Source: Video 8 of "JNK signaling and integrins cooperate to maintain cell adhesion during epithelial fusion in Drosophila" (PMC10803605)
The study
The authors film living Drosophila embryos during dorsal closure, when the epidermal sheets on the two sides of the embryo move towards the dorsal midline over the amnioserosa, an extraembryonic epithelium. They compare wild-type and mutant embryos to study JNK signalling and integrin adhesion.

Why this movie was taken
It is the reference recording of a JNK activity sensor in an otherwise wild-type embryo (Pnr-Gal4/UAS-JNK-KTR; Ubi-LifeAct-YFP). Pnr-Gal4 drives the green fluorescent sensor in the dorsal epidermis. By design, the sensor sits in the nucleus when JNK is inactive and in the cytoplasm when JNK is active. LifeAct-YFP labels actin and highlights the amnioserosa and the leading edge, the epidermal front facing it. Signal is shown in one panel with a Fire colour scale (white highest, dark blue lowest). Time-lapse confocal, dorsal view, anterior left. The printed clock runs from 00:00 to 10:19, with no unit given, probably hours:minutes (about 10.5 min per frame). Scale bar 30 µm.

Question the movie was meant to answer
Where in the dorsal epidermis is the JNK sensor nuclear or cytoplasmic, and does this change over time?

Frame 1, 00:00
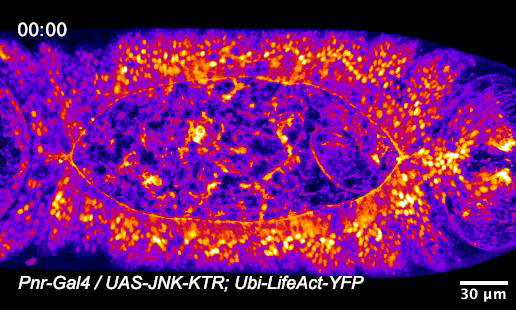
Dorsal closure is under way: two epidermal sheets are converging over the amnioserosa, which still fills an eye-shaped gap roughly 200 µm long and 90 µm wide. The sheets already meet at an anterior and a posterior canthus, where in other work they zip together. Their leading edge carries a nearly continuous LifeAct line, consistent with the supracellular actin cable. From earlier studies, this cable, contracting amnioserosa cells and zippering share the work of closure, while JNK in the leading-edge cells drives genes such as dpp and puckered.

The sensor is a JNK substrate whose phosphorylation favours nuclear export, so its location reports kinase activity cell by cell. Along both flanks, cells a little away from the gap have bright, round nuclei, indicating low JNK activity. Between them and the actin line, the epidermis shows mostly diffuse signal with few bright nuclei, and some dark, nucleus-sized spots, as expected if JNK is active there. Nuclear sensor is also prominent in the epidermis behind the posterior canthus.

Actin and sensor share one display, so nuclear shape is the safer guide than brightness. The bright, irregular patches over the amnioserosa are probably actin-rich structures rather than JNK readout. The question now is whether this band of activity persists as the sheets meet.

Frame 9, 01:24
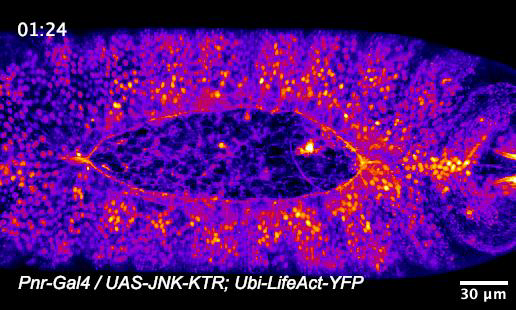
The epidermal sheets are closing from the sides and the ends at once: the amnioserosa gap has narrowed from about 90 to 60 µm and shortened from about 210 to 170 µm. The narrowing is front-loaded: the gap loses more than 10 µm in the first 20 minutes if the clock is in hours, is already just under 60 µm wide at 01:03 and has hardly changed at 01:24. Amnioserosa contraction and the still-continuous LifeAct cable could pull together early, with the stretched flanks then resisting more. Actin stays concentrated at both canthi, and a longer stretch of joined epidermis now lies behind the posterior one, consistent with zippering. The amnioserosa has lost most of its bright actin patches and shows a finer mesh, probably as its cells shrink apically; whether the patches were contractile or ingressing cells is unclear.

The JNK pattern persists. Cells bordering the cable still show diffuse sensor with few bright nuclei, while bright nuclei remain in segmental clusters farther out and along the older posterior seam. Nuclei ahead of the anterior canthus stand out better, perhaps from lower JNK, but embryo shift or focus could explain it. The overall dimming may be bleaching or falling expression, so it is not evidence of changed JNK activity.

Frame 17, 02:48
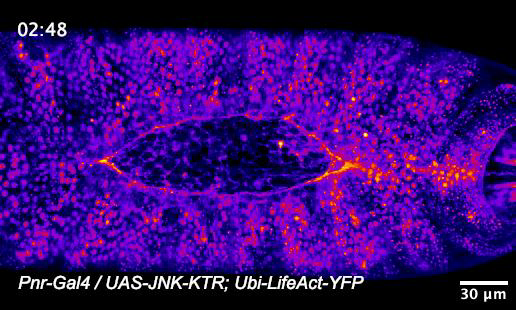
The amnioserosa gap keeps closing, but slowly: it narrows from about 57 to 50 µm and shortens from about 170 to 145 µm, so more now comes from the ends than from the sides. Both canthi converge by roughly 14 µm each, consistent with continued zippering. LifeAct thickens at the canthi, especially along one arm of the posterior one, where actin-rich edges are probably being drawn together. The cable remains nearly continuous between them.

The amnioserosa mesh fades, through contraction, bleaching or a focus change. Its one intense patch rounds up and shrinks sharply near the end. It moves about 16 µm anteriorly, but the posterior canthus advances almost as far, so the patch is probably carried with the contracting tissue rather than crawling through it. That fits an ingressing or dying amnioserosa cell better than a migrating hemocyte, though nothing here identifies it.

JNK readout still differs with position: many cells beside the cable show diffuse sensor, whereas nuclei stay distinct farther out and along the older posterior seam. The flank clusters dim and stand out less, but without clear nuclear clearing. This does not demonstrate JNK activation there, and the leading-edge band shows no clear switch to nuclear sensor.

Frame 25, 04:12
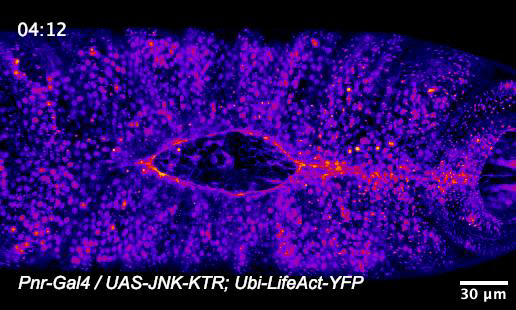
The epidermal sheets are now closing mainly from the ends: the amnioserosa gap shortens from about 145 to 95 µm, much faster than before, but narrows only from about 50 to 40 µm. Both canthi advance throughout and by similar amounts, roughly 25 µm at the anterior one and 22 µm at the posterior one, while the actin-rich arms of the cable come together behind the posterior canthus. This fits zippering becoming more effective as the edges meet at both ends, alongside continuing cable and amnioserosa contraction.

Within the amnioserosa, intense LifeAct patches vanish, reappear farther anteriorly and form a ring that fades. Ingression, cell death or a hemocyte remain possible, and the patches are probably not one cell, since they appear tens of micrometres apart without a visible path between them.

Many cells beside the cable still show diffuse sensor, consistent with sustained JNK activity, while round bright nuclei persist farther out. Along the newly joined seam, crowded actin and sensor signals overlap, so whether JNK switches off after contact is not yet readable there.

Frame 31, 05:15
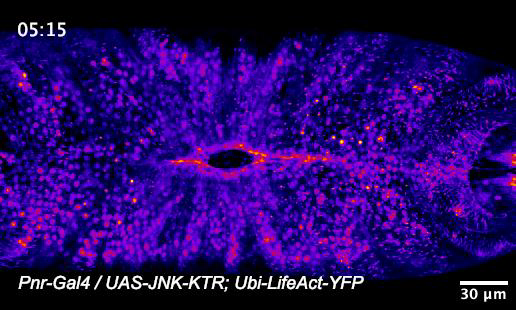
The epidermal sheets are now closing fast in both directions: the amnioserosa gap shortens from about 95 to 30 µm and narrows from about 40 to 12 µm. The anterior canthus advances farther than the posterior one, about 38 against 27 µm, partly because the anterior epidermis itself shifts toward the gap by roughly 8 µm. The narrowing speeds up to the end, while the shortening becomes fast early and then holds its pace. Sustained pulling on a shrinking opening, with zippering from both ends, could explain this. LifeAct stays strong around the gap and along the newest seams but fades along the older posterior seam, suggesting that cable actin disassembles after the edges join.

The amnioserosa forms one more brief, actin-rich patch near its anterior end, then darkens, probably as remaining cells contract and sink below the focal plane.

Flank epidermis now shows streaks converging on the gap, consistent with dorsoventrally stretched cells. Sensor there is diffuse with few distinct nuclei, fitting continued JNK activity, although stretching or defocus could blur nuclei. Round nuclei are readable near the midline beyond both recent seams, hinting that JNK falls after closure; whether these are former leading-edge cells is uncertain.

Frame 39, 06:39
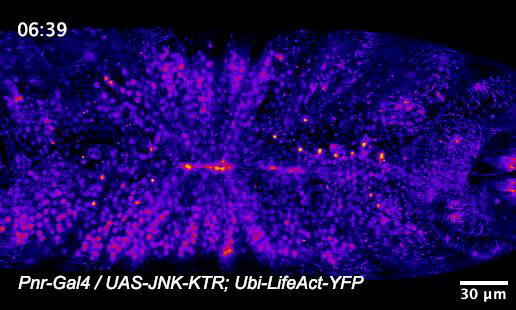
The epidermis completes dorsal closure: the last amnioserosa opening is a slit at 05:25 and is gone by 05:36, leaving a single midline seam. No amnioserosa is visible afterwards; it has probably been internalised beneath the epidermis.

The two sheets then begin to dismantle their actin at the join. LifeAct fades along the oldest posterior seam, and from about 06:07 a break opens just behind the final closure site. That stretch had joined only at about 05:15 to 05:25, yet it loses its line before the seam farther back, which joined earlier and still carries LifeAct at 06:39. Disassembly therefore follows contact but does not simply follow seam age; local tension or segmental differences could set the timing. The segment at the final closure site stays brightest. The midline epidermis ahead of it slides toward it by about 10 µm, so the join is still drawing tissue in.

In the flanks, round nuclei become clearer among the converging rows of stretched cells, especially late. JNK may be falling there, or cells may be relaxing or moving into focus. Beside the newest seam, sensor remains mostly diffuse with few distinct nuclei. This would fit JNK activity outlasting contact, but these cells are narrow, crowded and share their signal with seam actin, so a duration cannot be read.

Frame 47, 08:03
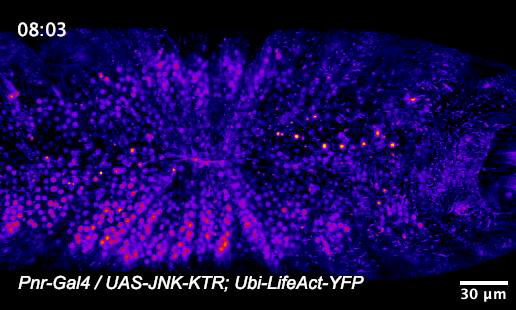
The joined epidermis is now dismantling its midline actin almost completely. The posterior LifeAct segment fades by about 07:10. The segment at the final closure site, initially about 30 µm long, shortens to roughly 10 µm while staying bright, then dims after 07:31 to a faint thread. Disassembly is probably only part of this: the anterior midline epidermis slides another 14 µm toward the site, matching the retreat of the segment's anterior end, so the actin line is probably also contracting and pulling cells in.

The embryo begins to jerk from side to side. Its dorsal epidermis shifts by about 8 to 12 µm between successive frames from 07:21 to 07:52 and then comes back, which fits early muscle contractions or rolling inside the eggshell.

Sensor-bearing nuclei become more discrete in the anterior epidermis, behind the final closure site and in parts of the flanks, with darker surroundings. This suggests that JNK activity is falling in many cells. The blur at 07:21 coincides with a shift, so movement explains some of the variation but probably not the whole trend.

Around the last closure point, cells still form converging, stretched rows, mostly diffuse at 07:31. Small, dim nuclei become resolvable beside the seam by 07:52, so the sensor may be returning to nuclei there about two hours after contact, although crowding makes this tentative.

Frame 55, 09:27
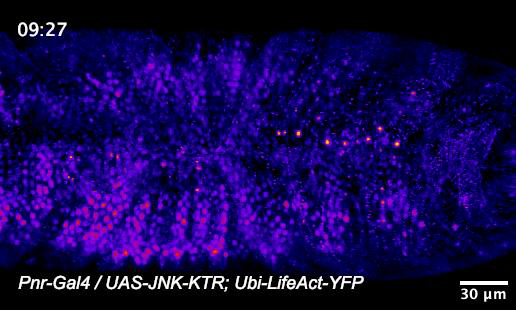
The joined epidermis finishes dismantling its midline actin. LifeAct at the final closure site weakens to an intermittent thread, still traceable at 08:55 but no longer distinct by 09:27. The two sheets stay joined without it, so ordinary cell junctions probably now hold the seam. The anterior midline epidermis keeps sliding toward this site, by about another 15 µm, and the rows of stretched cells still converge on it until about 09:16, so tension or growth continues to gather tissue here after the bright cable has gone.

Most flank cells keep round, sensor-bearing nuclei, clearest in segmental rows on one side, which fits low JNK activity. Near the last closure point, small, dim nuclei can be picked out among diffuse signal when the embryo is still, so JNK is probably falling there too, but no clear switch is visible.

The embryo keeps moving. Its dorsal epidermis jumps sideways by about 7 µm at 08:13 and back by 08:24, and smears again at 08:34. At 09:27 the anterior midline darkens and nuclei on one flank blur unevenly. The embryo has probably rolled or moved in depth, perhaps through early muscle twitches, so this is not evidence of JNK reactivation.

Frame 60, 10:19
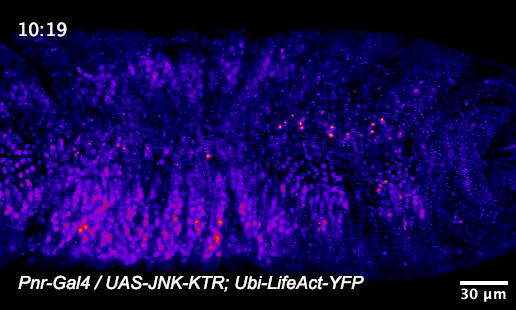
The joined embryo keeps moving, probably through early muscle contractions, and its seam holds with no gap reopening. Epidermal nuclei smear at 09:37, return as crisp, round spots at 09:48 and 09:58, then blur or stretch again at 10:09 and 10:19. Such rapid reversals across whole flanks fit movement during scanning better than sensor cycling in and out of nuclei. The rows of cells converging on the last closure site are visible again at 09:48, so tissue there keeps its stretched arrangement.

When the embryo is still, most flank cells show nuclear sensor, consistent with low JNK activity. Around the last closure point, small, dim nuclei can be resolved among diffuse signal at 09:48 and 09:58, so JNK has probably fallen there as well, but the contrast is too weak to demonstrate full shut-off.

Bright puncta persist in a row beside the older posterior midline, mostly on one flank. One has been a close pair since about 07:52, so it is a real doublet; others look doubled only at 10:19, probably through movement. The fine stippling farther back resembles the regular LifeAct dots that cover the epidermis of a LifeAct-only embryo in the same study, so it is probably actin-rich hair precursors. The larger puncta may be sensory or cuticular structures; they are too small to be JNK readout.

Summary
Two epidermal sheets close the back of the embryo by converging over the amnioserosa. A nearly continuous LifeAct cable lines their leading edges. From earlier work, cable tension, amnioserosa contraction and zippering share the task, while leading-edge JNK drives the supporting gene expression.

At 00:00 the amnioserosa gap is about 210 by 90 µm. It first narrows, to just under 60 µm by 01:03, then shortens mainly from its ends, from 145 to 95 µm between 02:48 and 04:12. Both canthi advance as actin gathers there, consistent with zippering. Closure speeds up, leaving about 30 by 12 µm at 05:15 and no gap by 05:36.

The sheets then dismantle their midline actin, patch by patch. LifeAct at the last closure point is a faint thread by 08:03 and indistinct by 09:27, yet the seam holds. Meanwhile the anterior midline epidermis slides toward this point. Flank nuclei become clearer from about 06:39 to 08:03. From about 07:21, sideways jerks, probably early muscle contractions, shift and repeatedly blur the epidermis.

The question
The movie answers this partly. At 00:00 the sensor is nuclear in many flank cells and behind the posterior canthus (low JNK), but mostly diffuse beside the leading edge, with some nucleus-sized dark spots (probably active JNK). This difference persists, less sharply, at 02:48.

By 05:15 nuclei are readable near the midline beyond the recent seams, and by 08:03 they are discrete in much of the flank and anterior epidermis, suggesting falling JNK. Around the last closure point the sensor stays mostly diffuse until about 07:31; from 07:52 small, dim nuclei are resolvable in the steadier frames, so JNK has probably fallen there too, later than elsewhere or simply later resolved. Crowding, shared actin signal, dimming and movement limit the reading; the blur at 10:19 is not reactivation.

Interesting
First, midline actin does not disappear simply in order of seam age. It lasts longest at the final closure site (to about 09:16), but a stretch just behind it, joined at about 05:15 to 05:25, loses its line by 06:39, while an older stretch farther back keeps it until about 07:00. A contact timer alone does not explain this; local tension or segment identity might. I am fairly sure of the pattern, less of the cause. Imaging myosin and E-cadherin with laser cuts along the seam would test this.

Second, tissue keeps gathering at the last closure point. Rows of stretched cells converge on it from 05:15 to at least 09:48, and a bright spot on the anterior midline moves about 40 µm toward it between 05:46 and 09:48, with nearby nuclei appearing to follow, while the posterior epidermis does not approach. Lasting seam contraction or movement of the anterior segments could drive this. The motion is clear, the mechanics unknown; recoil after ablation, with a membrane marker, would help.

Third, bright puncta form a spaced row beside the posterior midline, mostly on one flank, already by 05:15, and remain at 10:19. They may be sensory structures, cuticular structures or debris. Their persistence is clear, their identity a guess; a sensory-neuron marker and separate actin and sensor channels would help.

